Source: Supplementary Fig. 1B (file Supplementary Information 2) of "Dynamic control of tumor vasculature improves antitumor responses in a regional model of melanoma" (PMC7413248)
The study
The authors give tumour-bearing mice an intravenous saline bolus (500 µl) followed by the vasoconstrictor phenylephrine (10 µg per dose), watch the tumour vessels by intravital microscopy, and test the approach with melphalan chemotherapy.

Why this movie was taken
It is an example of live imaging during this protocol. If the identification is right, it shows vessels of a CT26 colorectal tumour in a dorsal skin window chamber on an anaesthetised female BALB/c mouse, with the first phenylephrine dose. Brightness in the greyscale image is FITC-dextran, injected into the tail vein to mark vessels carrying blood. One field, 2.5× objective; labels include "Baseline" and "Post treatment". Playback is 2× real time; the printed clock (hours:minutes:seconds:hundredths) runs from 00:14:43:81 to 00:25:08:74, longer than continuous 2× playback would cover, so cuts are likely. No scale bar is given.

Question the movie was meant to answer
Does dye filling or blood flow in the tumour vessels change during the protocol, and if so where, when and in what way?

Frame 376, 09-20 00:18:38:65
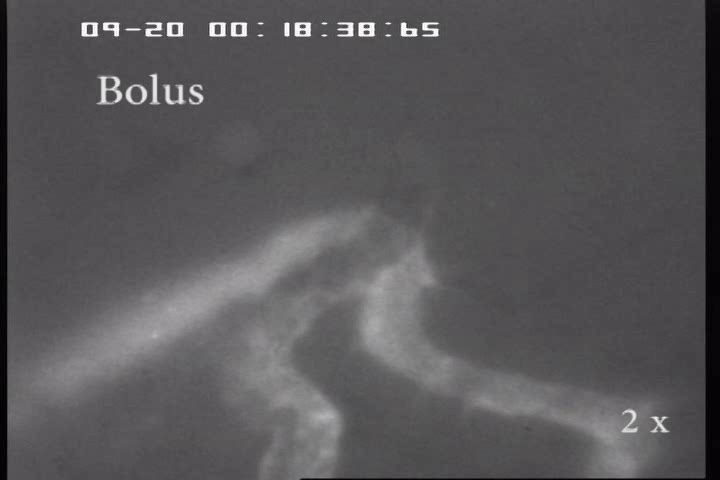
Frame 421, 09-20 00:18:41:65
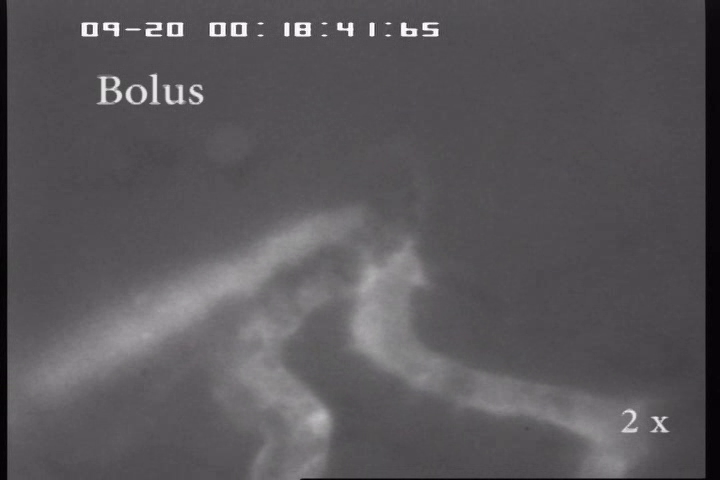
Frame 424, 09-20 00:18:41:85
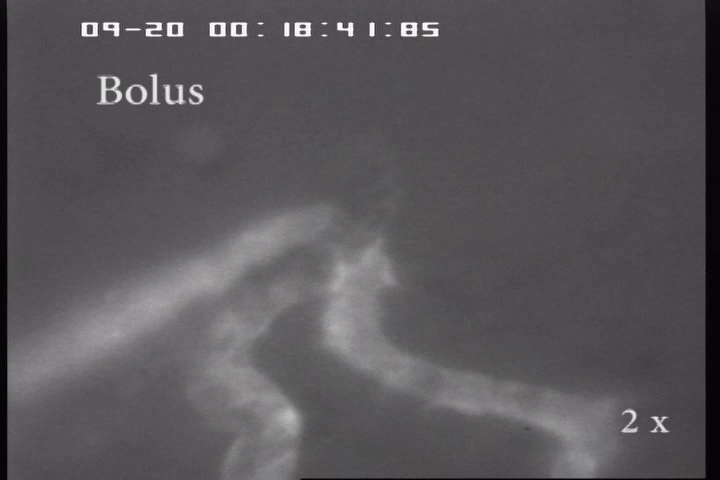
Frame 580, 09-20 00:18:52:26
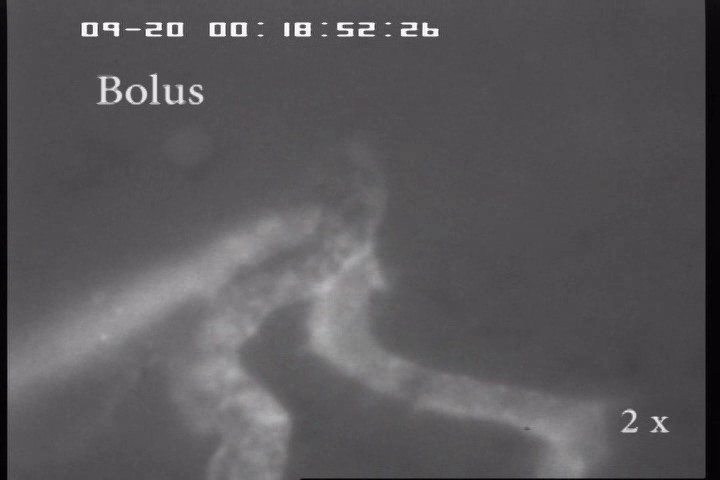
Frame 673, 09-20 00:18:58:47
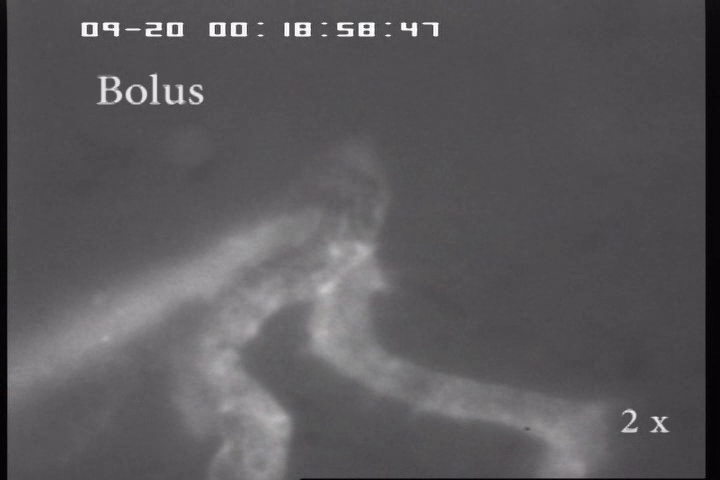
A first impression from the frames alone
The two inflow vessels trade dominance, and the weak one ends as the fastest. Frames (speeds from the running notes): the winding vessel goes from about 0.5 to 1 and then 0.4 widths/s across bolus, phenylephrine and post-treatment, while the curved vessel goes from about 0.1 to zero or reversed and then about 1 width/s. Main calibres broadly hold. Inference: a shared outlet couples the two vessels, so when one feeder wins the other is held back, and when the winner relaxes the other empties through the outlet. The post-treatment state is not a return to baseline but a different flow pattern, which could matter for when chemotherapy is given. The switch itself falls in a four-minute unseen gap, and this is one field.

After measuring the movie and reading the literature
Two joining tumour vessels swap which flows faster
In one field of one mouse tumour, a vessel that stopped and ran slightly backwards after a vasoconstrictor was the faster of two joining vessels four minutes later, while its neighbour had slowed by about half.

The test that the coupling idea most needs came out against it, or at least empty. Within single clips the two vessels do not change speed in opposite directions to a significant degree, in 3 of 3 testable clips. The switch itself falls off camera, and neither of two other movies repeats it. What follows is one field of one mouse.

The title card reads CT26. A horizontal vessel and a vertical zig-zag vessel run to one junction, and a diagonal band carries blood away from it. The first reader's speed pattern is there, though the vessel names seem swapped.

At baseline the horizontal vessel flows at 15 pixels per second and the vertical one is dark, with no trackable motion. After saline they run at 25-32 and 8-10, so both rise and nothing is traded. Under phenylephrine the vertical vessel slows from 10 to 5, stops and runs backwards at 4-7, while the horizontal one continues forward at about 50 or more. Four minutes later the vertical runs at about 100 and the horizontal at 25. Wall patches nearby barely move, so the reversal is not drift. Whether the horizontal vessel truly accelerated is uncertain: on two of five sampling lines it slowed across the refocus. Calibre could not be judged.

Seen, then: one inlet stops and reverses while its neighbour keeps flowing, and later their order is inverted. Untested: why. Back-pressure at a shared junction would do this, and the speeds rank exactly inversely across the four later states, though two of those are parts of one clip. But outlet speed fell rather than holding constant, both inlets rose at bolus, and unequal changes in upstream supply need no coupling. I now favour unequal supply (about 0.5) over junction competition (about 0.3).

In 4T1 neighbouring channels slow, reverse and recover together; in B16 the authors' labels show the same for two vessels. Neither is shown to have this junction.

The paper reports half of this: the vertical vessel is restored, stops near 20:39 and speeds up about three minutes after the dose. Figures 1, 2 and 3 and the supplement add no speeds for this field. I found no mention of the vertical vessel's slight reversal or of the horizontal one staying fast and later slowing. Stopped or reversed flow in tumour venules under vasoconstriction is already known, and zero-flow links are predicted for redundant networks. This is a modest new example of known network behaviour, with its mechanism open.

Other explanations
1. Junction competition as the first reader proposed (about 0.3). For: one inlet runs backwards while its neighbour flows forward, as back-pressure would do; exact inverse rank in four later states; centreline speeds of the two inlets sum to about 60 px/s before and after reversal. Against: no significant within-clip inverse relation in 3 of 3 clips; the sum ignores calibre, and outlet speed did not stay constant; both rise at bolus; 0 of 2 other movies.
2. Focus, depth or line-placement artefact for part of the speed changes (about 0.15). For: stage and focus shift at 20:40-20:41; right-vessel speed spans 20-70 px/s by sampling offset. Against: reversal and the post-treatment values are much larger, and vector maps agree.
3. Aliasing of the +100 px/s value (low): lags 1-4 agree, but correlation is weak.
4. Dye arrival mistaken for flow (low): moving texture was tracked, but undyed flow at baseline cannot be excluded.

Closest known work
Nearest: PMC7413248 (opened, source). Same: restored vessel slows, stops and speeds up. Left as new: its slight reversal, and a partner vessel that stays fast meanwhile and is slower later, in this one field.
PMC8823427 (opened, abstract from the same lead author): restored flow and transient reversal, no paired vessels.
PMC2033822 (opened passages): intermittent flow, defined as stopped or reversed for more than 5 s, rises in tumour venules under NOS inhibition; no paired inlets.
PMC2409553 (opened passages): catecholamine-induced tumour flow stasis and recovery.
PMC9270315 (opened passages): theory of zero-flow redundant vessels and oscillations in tumour-like networks.
PMC12028601 (opened passages): steal through outflow pressure differences, organ scale.

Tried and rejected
Within-clip inverse relation of the two speeds: not significant in bolus, phenylephrine or post; the last stretch after the refocus has only three windows and was not tested. Two of nine post windows for the vertical vessel gave outlying values (0 and 60), showing weak tracking. Acceleration of the horizontal vessel while the other stops: depends on sampling line, so not claimed. Whole-clip registration across the refocus: replaced by two separate registrations. Reversal as drift: rejected from wall patches. Calibre by half-maximum: unreliable. Outlet speed post treatment: no usable peak. Vector velocimetry in B16 and in 4T1 bolus and post: no usable vectors. Resistance model: not fitted, inputs unknown. First wall script failed on a software argument.

